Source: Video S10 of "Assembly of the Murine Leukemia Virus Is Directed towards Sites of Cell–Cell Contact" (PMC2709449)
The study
The authors use spinning disc confocal 4D imaging and single-particle tracking to follow individual MLV particles in living cocultures of virus-producing and uninfected target cells, asking where on the producer cell particles assemble.

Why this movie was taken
It tests the cytoplasmic tail of the viral Env glycoprotein. The producer cell (apparently HEK293) makes MLV with Env ΔH8ΔCT: the tail is removed, and histidine 8 is deleted to suppress cell-cell fusion while keeping receptor binding. The comparison is Env ΔH8 with an intact tail. Red: Gag-YFP, labelling virus particles and diffuse Gag in the producer. Green: CFP, on dynamin2 in the producer and on the MLV receptor mCAT1 in target rat XC cells; CFP accumulation is used to mark contact zones. Left panel: red only; right panel: red and green. Images are merged z-stacks. Clock starts at 00:00:00; frame interval and scale are not given here. The last frame appears to be an overlay of all frames, so its clock is unreadable.

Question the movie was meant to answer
Where on the producer cell do new Gag particles appear, relative to the contact zone, when Env lacks its cytoplasmic tail?

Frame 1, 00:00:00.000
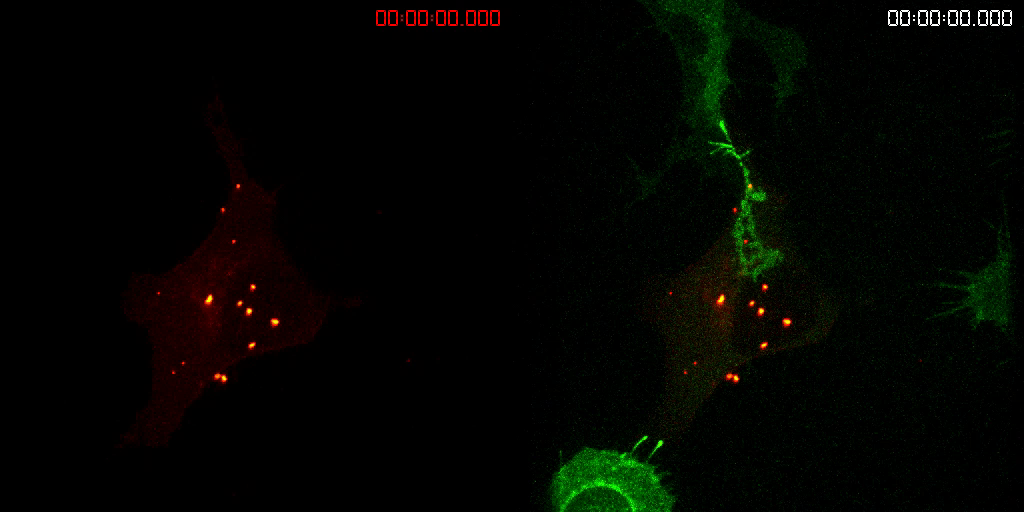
The producer cell makes MLV Gag, which is known to gather from the cytosol at the inner face of the plasma membrane, multimerise into a particle and bud, taking up Env. The neighbouring XC target cells display the receptor mCAT1, and Env on the producer's surface binds it, so receptor accumulates where the two cells adhere. This movie asks whether Env's cytoplasmic tail is needed to bias Gag assembly toward that contact. Here the tail is missing while receptor binding is retained, so contact and assembly can be examined separately.

A contact already exists: one target cell has extended a process onto a tapering arm of the producer, where mCAT1-CFP is concentrated in a bright, lacy patch, probably reflecting Env engagement. A second target cell points two club-tipped filopodia at the producer's opposite end, without an obvious broad contact zone.

The producer contains diffuse Gag-YFP, an available pool for assembly, plus roughly fifteen puncta. A few small ones lie at or beside the mCAT1 patch, but most, including the brightest, lie over the cell body away from it. The large ones may be particle clusters or Gag on internal membranes; the merged z-stack cannot separate these. All predate the recording, so only puncta that appear or brighten later can reveal where Gag is being added.

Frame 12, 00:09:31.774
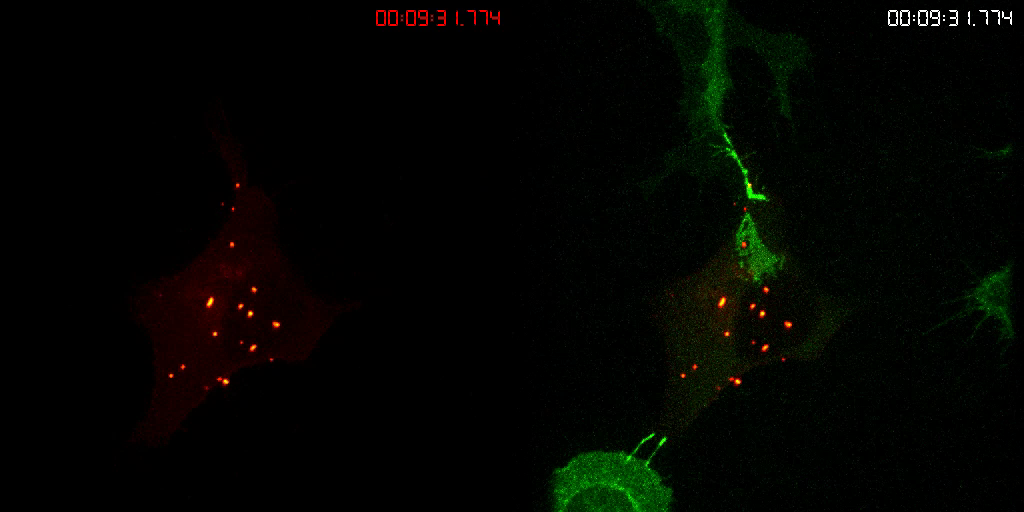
The producer is adding Gag both inside and outside the target contact. The punctum already lying in the mCAT1-rich patch roughly doubles in brightness over these nine minutes, while the large body puncta fade slightly, so Gag is probably still being recruited to a site under engaged receptor.

The new puncta mostly arise elsewhere. One emerges faintly in the central cell body within the first few minutes and brightens to a distinct spot; a second briefly beside it is gone later, so fusion or movement could contribute. Another starts faintly beside an older large punctum by about 8 min, weaker ones appear near the lower margin, and two small spots at the opposite end from the contact brighten in place.

One small punctum appears at about 7–8 min at the patch's narrow upper tip, so the contact also starts sites. A spot at the patch's lower edge shows only in isolated moments, suggesting movement rather than assembly.

The target's receptor-bearing process remodels: gaps in the lacy patch partly fill, suggesting spreading adhesion, while its bridge to the foot above thins and parts by about 7–8 min. The patch therefore holds on although its visible receptor-rich link is lost.

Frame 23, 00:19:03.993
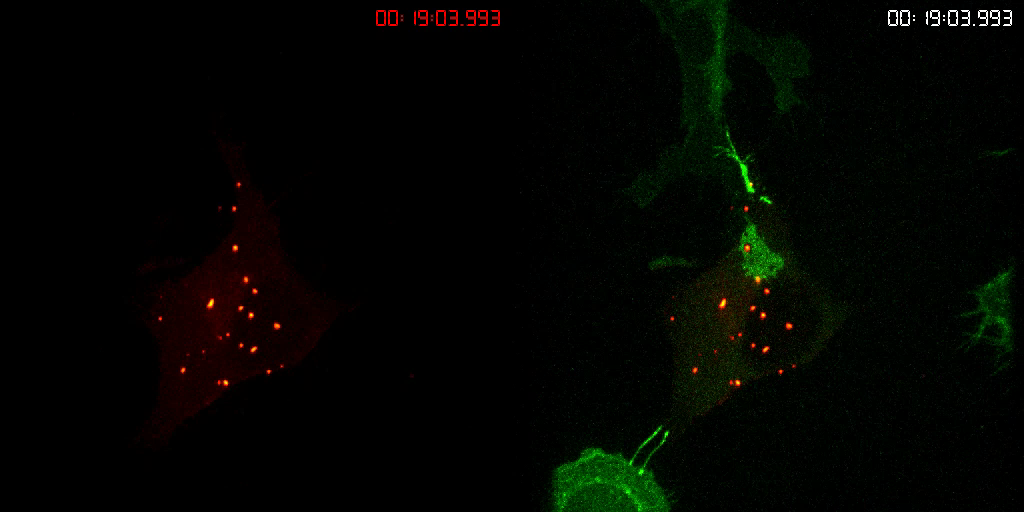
The producer keeps starting Gag puncta mainly outside the mCAT1-rich patch. One brightens at the producer's left edge, another joins the lower margin, and faint spots appear in the central and left body, consistent with dispersed recruitment from the cytosolic Gag pool.

The contact still gains Gag. The older punctum inside the patch brightens by nearly half again, and the small one above its tip grows steadily until about 17 min and stays, as growing assembly sites would. A bright spot in the patch's lower part is different: after faint, shifting Gag signal there, it is suddenly bright at about 12 min, then wanders sideways and reaches the lower border. Transport of existing Gag, perhaps on a vesicle, fits better than assembly. Its source is unclear, because the central puncta are still in place when it appears and dim only afterwards.

The target's patch compacts and its remaining gaps fill, and part of the receptor-rich foot above separates from its process at about 15 min, suggesting retraction or tearing. The producer's outer arm begins to thin. Adhesion outlasts this remodelling, without clearly concentrating new sites beneath it.

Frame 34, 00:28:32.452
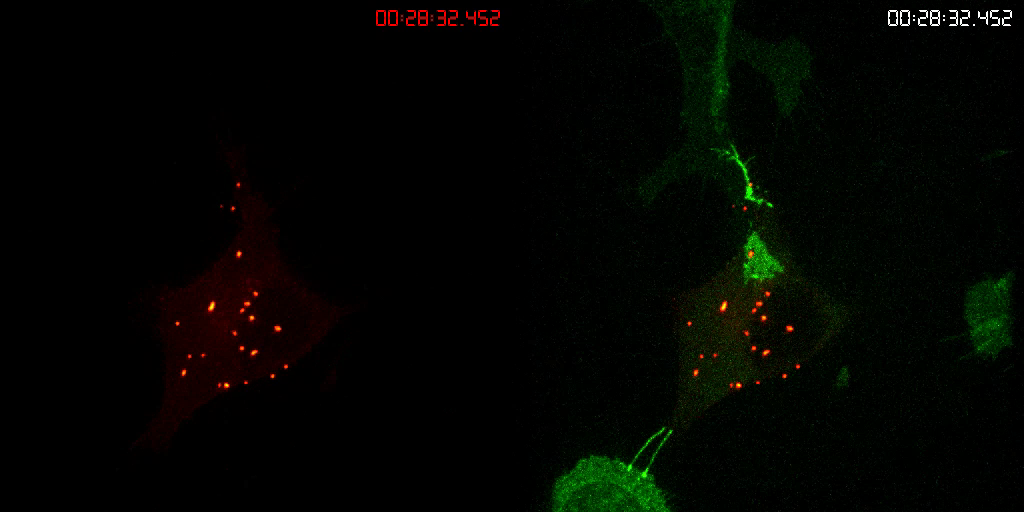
The producer continues to assemble Gag away from the contact. Two faint spots in the left cell body brighten over several minutes and hold their places, as sites drawing on the cytosolic Gag pool should. Another punctum appears on the lower margin by about 21 min and persists, while two older margin spots farther along strengthen.

I see no new punctum form inside the mCAT1-rich patch. The one already there stops brightening after about 21 min and drifts slightly with the patch, and the punctum above its tip shows no further growth, so both sites may have filled. The mobile bright spot at the patch's lower border wanders toward and away from a neighbouring spot, then moves into the cell body, strengthening the case for transport of existing Gag. Two central puncta repeatedly merge and separate before ending as one spot, so that change need not be assembly.

The patch stays dense, so adhesion persists while the producer's arm keeps thinning and leaves the punctum above the tip at its Gag-filled margin. The receptor-rich foot above appears rejoined to its process at the end, making permanent tearing less likely.

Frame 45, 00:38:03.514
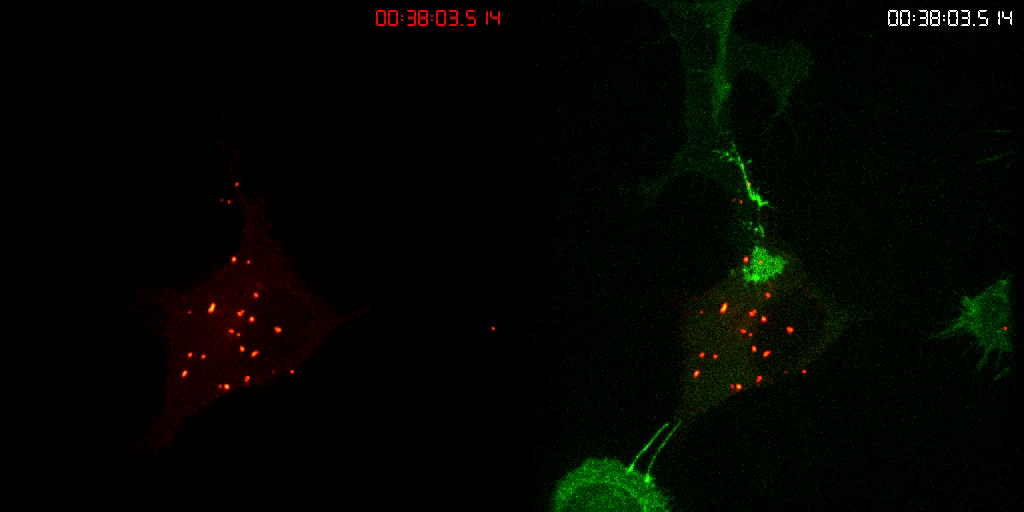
The contact zone now gains its own assembly site. At about 32 min a faint Gag punctum appears within the mCAT1-rich patch, then stays and brightens several-fold to the end, as local recruitment of cytosolic Gag would produce. Missing the Env tail therefore does not bar assembly there, though one site is no sign of enrichment. The older punctum ends on the patch's border, largely because the patch reshapes and the producer's edge draws back.

Elsewhere, Gag is both added and redistributed. Two small puncta in the left body keep brightening, and a new one fades in at the upper left from about 35.5 min and grows. The older punctum from the left edge, after drifting inward, vanishes by about 36 min; release or movement out of the imaged depth could explain that. A lower-margin punctum brightens, while two others on that margin converge by about 34.5 min, leaving one dimmer spot.

A Gag punctum also appears already bright over the isolated CFP-positive cell far from the producer, then shifts position. Lacking diffuse Gag, that cell probably captured a free particle.

The target's receptor patch rounds up as its tip withdraws, and beaded mCAT1 strands form between it and the foot, suggesting membrane drawn out as the producer's arm narrows while adhesion holds.

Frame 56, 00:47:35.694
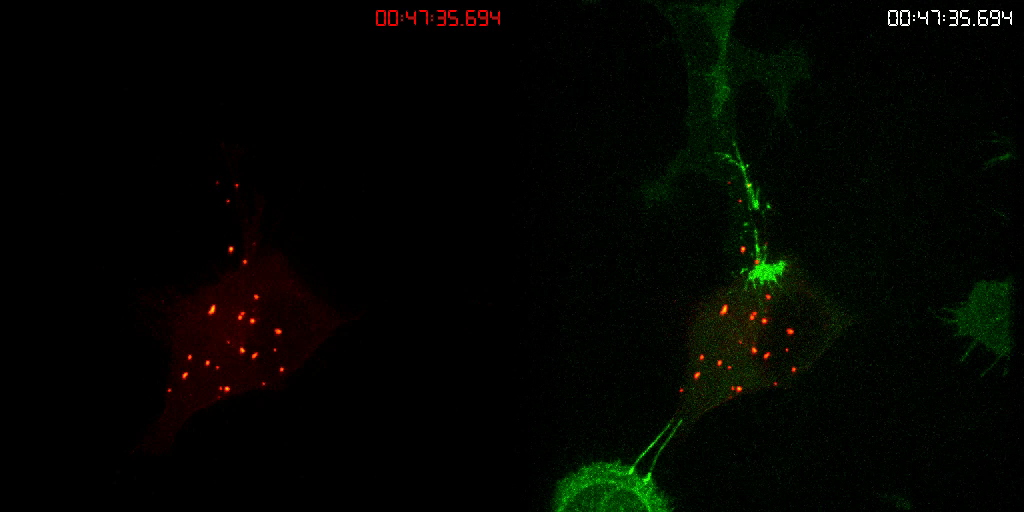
The producer starts several Gag sites away from the contact. One fades in on its lower-left margin from about 40 min, and others on the far side of its body, the lower margin and the lower central body between about 41 and 44 min. Each brightens over several minutes and largely holds its place, as assembly from the cytosolic pool would. The punctum that had grown at the upper left dims abruptly at about 42 min, and a lower-margin punctum disappears; release or movement could explain either.

No new site forms in the mCAT1-rich patch, but the one that arose there brightens until about 42 min and then levels off. Its rise took about ten minutes, close to the 8–9 min measured for an HIV-1 Gag shell (PMC2766258). It ends at the patch's upper edge as the patch flattens.

The larger neighbour moves along the arm and is left outside the producer's Gag-filled margin as the arm narrows to thin strands. Gag that had grown at the contact is therefore probably being held from the target side, or on a retraction fibre.

The target's patch becomes compact and fringed while mCAT1 strands above lengthen, probably retraction fibres.

On the isolated cell, the Gag particle roams widely, then disappears after about 44 min; detachment, uptake or leaving the field could explain its loss.

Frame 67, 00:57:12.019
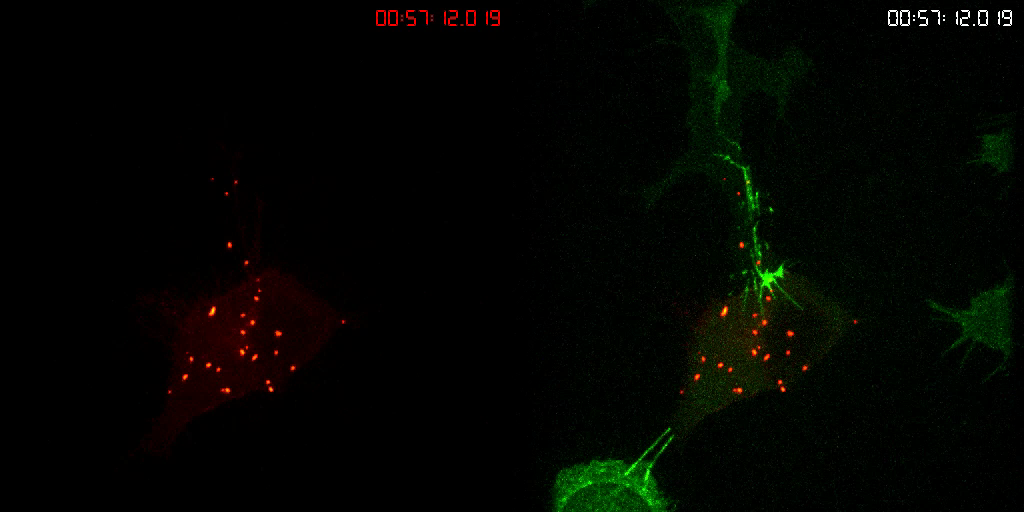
The producer still starts most visible Gag sites outside the mCAT1-rich contact. Faint spots in the right and lower central body keep strengthening in place, as continued recruitment would produce. Another fades in at the producer's far corner and is clear by about 55 min, though the facing cell's projections do not reach it. A second lower-margin punctum is different: it appears almost at full brightness at about 53 min beside an older one, so arrival fits better than assembly. A central pair only separates.

Two kinds of Gag reach the contact. A faint punctum brightens on the thinning arm, then from about 51 min moves stepwise down into the patch. Separately, at about 55.5 min, a faint punctum appears just below it at the patch's lower edge while the traveller is still visible above, and brightens there; this is a candidate assembly site.

The site that arose in the patch at about 32 min now lies at the producer's receding margin among the mCAT1 strands, as the arm shrinks away from it.

The target's patch contracts into a star with long spikes across the producer from about 51 min. These could be new mCAT1-bearing filopodia or retraction fibres; either way, adhesion persists while its area shrinks.

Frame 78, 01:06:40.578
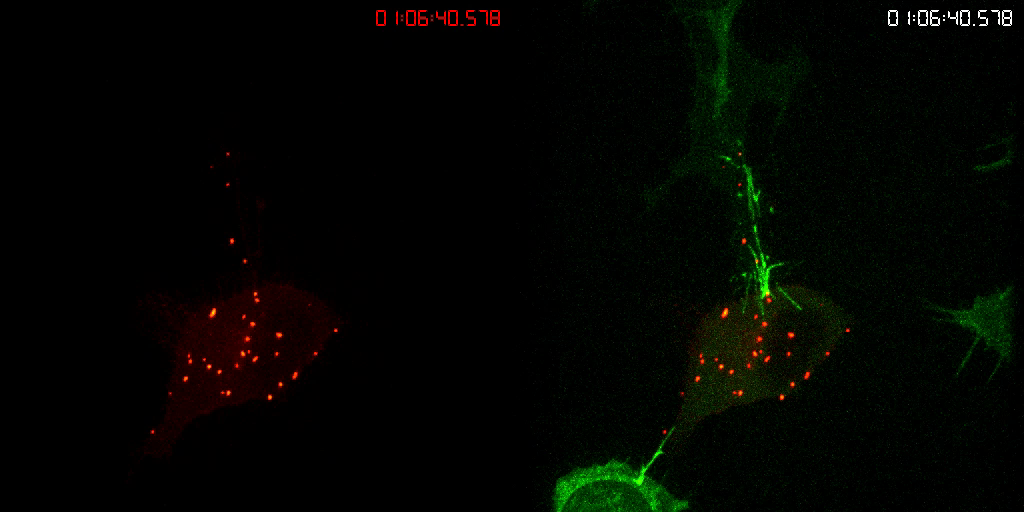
The producer keeps starting Gag sites away from the mCAT1-rich contact. One appears faintly on its right margin at about 58–60 min and brightens in place, and two weaker ones in the left cell body persist and grow, consistent with recruitment from the cytosolic pool. Two lower-margin puncta separate, which is redistribution.

The contact's lower edge is also gaining Gag. The punctum there brightens steadily for more than ten minutes, without a jump when the punctum that had travelled down the arm vanishes at about 59 min. Local Gag addition therefore fits better than fusion. The target's receptor star meanwhile narrows and loses spikes, as a contracting adhesion would, and now overlaps this punctum partly because it shifts.

Several puncta remain where the producer's arm used to be, along mCAT1 strands and outside its diffuse Gag, so they are probably released particles held by the target or by retraction fibres. One leaves the foot at about 1:02, moves a short way toward the target and pauses.

Near the opposite end, a punctum appears already bright at about 1:03, then moves along the tapered tail and reaches the tip of one of the second target's filopodia by about 1:06. Transport of existing Gag fits better than assembly. The other filopodium shortens and joins the first, leaving one strand without a broad mCAT1 patch.

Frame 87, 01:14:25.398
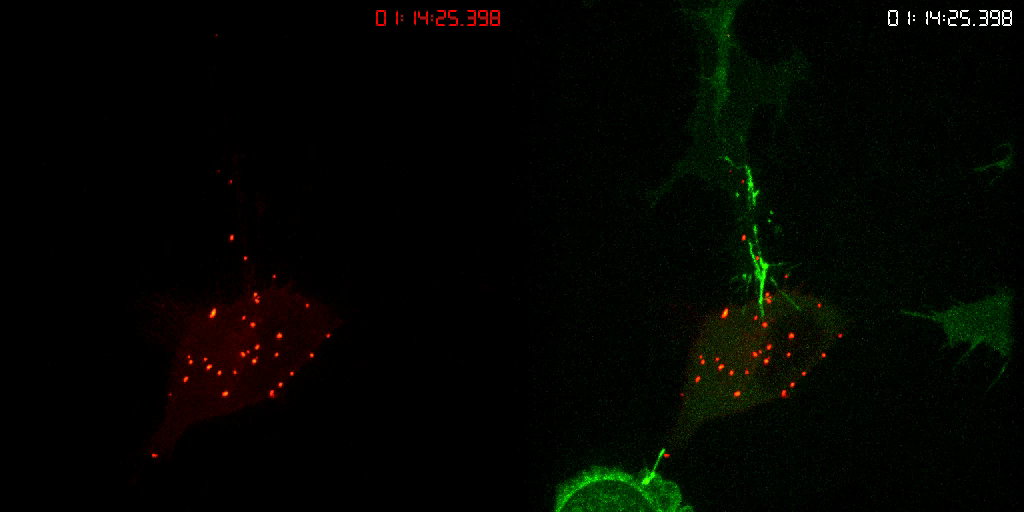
A Gag particle appears to be carried toward the first target's cell body. The punctum paused beyond the old arm holds still until about 1:10, then one runs outward in irregular steps over the target's process. This directed travel, outside any diffuse producer Gag, suggests a released particle, though surface and internal transport cannot be distinguished, and a brief Gag flash farther out at about 1:08 means a second particle is possible.

The producer meanwhile starts Gag sites on both sides of the question. One fades in from about 1:07–1:08 on its upper right margin, away from the patch. Another fades in at about 1:08 beside the contact's spikes and brightens steadily in place; assembly is likely, but it lies outside the dense mCAT1 core. Two lower puncta merge, while margin puncta separate and regroup.

The target's receptor star narrows into a stem, leaving the formerly overlapping punctum alongside, so that overlap owed much to the shifting patch.

At the opposite end, Gag wanders back and forth along and beside the tail before lying next to the second target's filopodium at the end. That filopodium shortens gradually, fastest in the last few minutes. A gap separates the two during most of this, so filopodial pulling is not evident.

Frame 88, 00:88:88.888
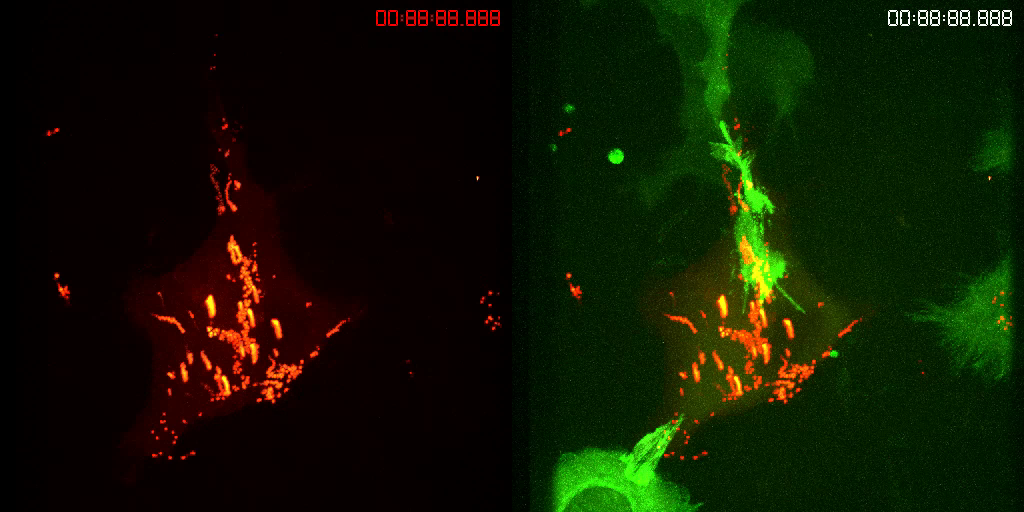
Summed over the recording, the producer's Gag sites cover nearly its whole body and lower margin, far beyond the mCAT1 band. With tailless Env, receptor engagement persisted but did not confine Gag there. This overlay adds no later time point and mixes old, new and travelling puncta, so the appearances tracked earlier remain the evidence for assembly.

Many body puncta leave short, similarly angled streaks, as Gag held in a slowly shifting cell would. Along the lower margin and in the centre they smear into clouds, fitting local wandering and regrouping. Gag also tracks along the arm, and the separated dots around the tail fit a particle wandering rapidly near the second target. Scattered dots over the isolated cell again suggest a roaming captured particle.

Gag overlaps the mCAT1 band heavily, but long-lived puncta, transport, the withdrawing arm and the moving patch all contribute. Dispersed assembly fits a role for the Env tail in polarising Gag; proving it requires comparison with intact-tail Env.

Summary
MLV Gag moves from the producer's cytosol to its plasma membrane, multimerises and buds with Env. Env binding to mCAT1 holds the target against the producer and concentrates receptor at their contact. At the start the producer has roughly fifteen Gag puncta, mostly over its body, and a target already adheres through a lacy mCAT1 patch. By 9–19 min new puncta brighten in the cell body and along the free margins, while the punctum already inside the patch triples in brightness by about 21 min. A new site arises within the patch at about 32 min and grows for about ten minutes. Most later sites lie elsewhere: four at about 40–44 min, others at 58–60 and 67 min. By 1:06:40 puncta are more numerous and widely dispersed.

The patch fills in by 19 min, then compacts, turns star-shaped from about 51 min and narrows to a stem by 74 min, while the producer's arm thins and withdraws. Adhesion persists throughout. Puncta that grew at the contact are left outside the producer as the arm withdraws. Some Gag also travels, around the tail from about 1:03 and outward over the target's process after about 1:10.

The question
With tailless Env, new Gag puncta appear dispersed over the producer, mostly outside the mCAT1-rich contact: in the central and left body and on the lower, right and upper right margins. Of about 25 puncta that fade in and brighten, four are at or beside the contact: at its tip (7–8 min), within it (32 min), at its lower edge (55.5 min) and by its spikes (1:08). The patch covers only about 5% of the producer's projected area, or about 14% with a narrow border, so this small number shows neither exclusion nor clear preference.

The movie answers partly. The intervals ending at 9:31, 28:32 and 47:36 show dispersed appearance best; the overlay shows spread but not birthplaces. Merged z-stacks, travelling puncta and a shrinking patch limit certainty. In the companion intact-tail movie, about six of 22 such puncta form along the target-facing edge, but its contact has a different shape and that count is rough. The tail's role needs matched, area-corrected counts over many cells.

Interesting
1. Gag that grew inside the contact ends outside the producer's Gag-filled margin, among mCAT1 strands, and a punctum paused beyond the old arm gives way to one running over the target's process after about 1:10. Tailless Env may still support particle transfer. The positions and movement are clear; whether the particles were released or internalised is not. Colabelling Env and a target membrane marker, with actin or myosin inhibitors, would separate surface riding from endocytic transport.

2. Gag roams around the producer's tail, touches the tip of one of the second target's filopodia at about 1:06, wanders off and lies beside it again at the end, while that filopodium gradually shortens. Filopodial engagement might capture existing Gag without a broad contact. This is a weak inference from one particle. Comparing Gag traffic toward targets with and without mCAT1, or with receptor-binding-defective Env, would test it.

3. The target's mCAT1 patch contracts to about half its area, into spikes and strands, as the producer's arm withdraws. Env–receptor bonds may bear tension and draw out membrane. Contraction is clear, but its driver is uncertain, and the spikes could be new filopodia. Imaging labelled actin, with myosin inhibition in one partner at a time, would distinguish these.

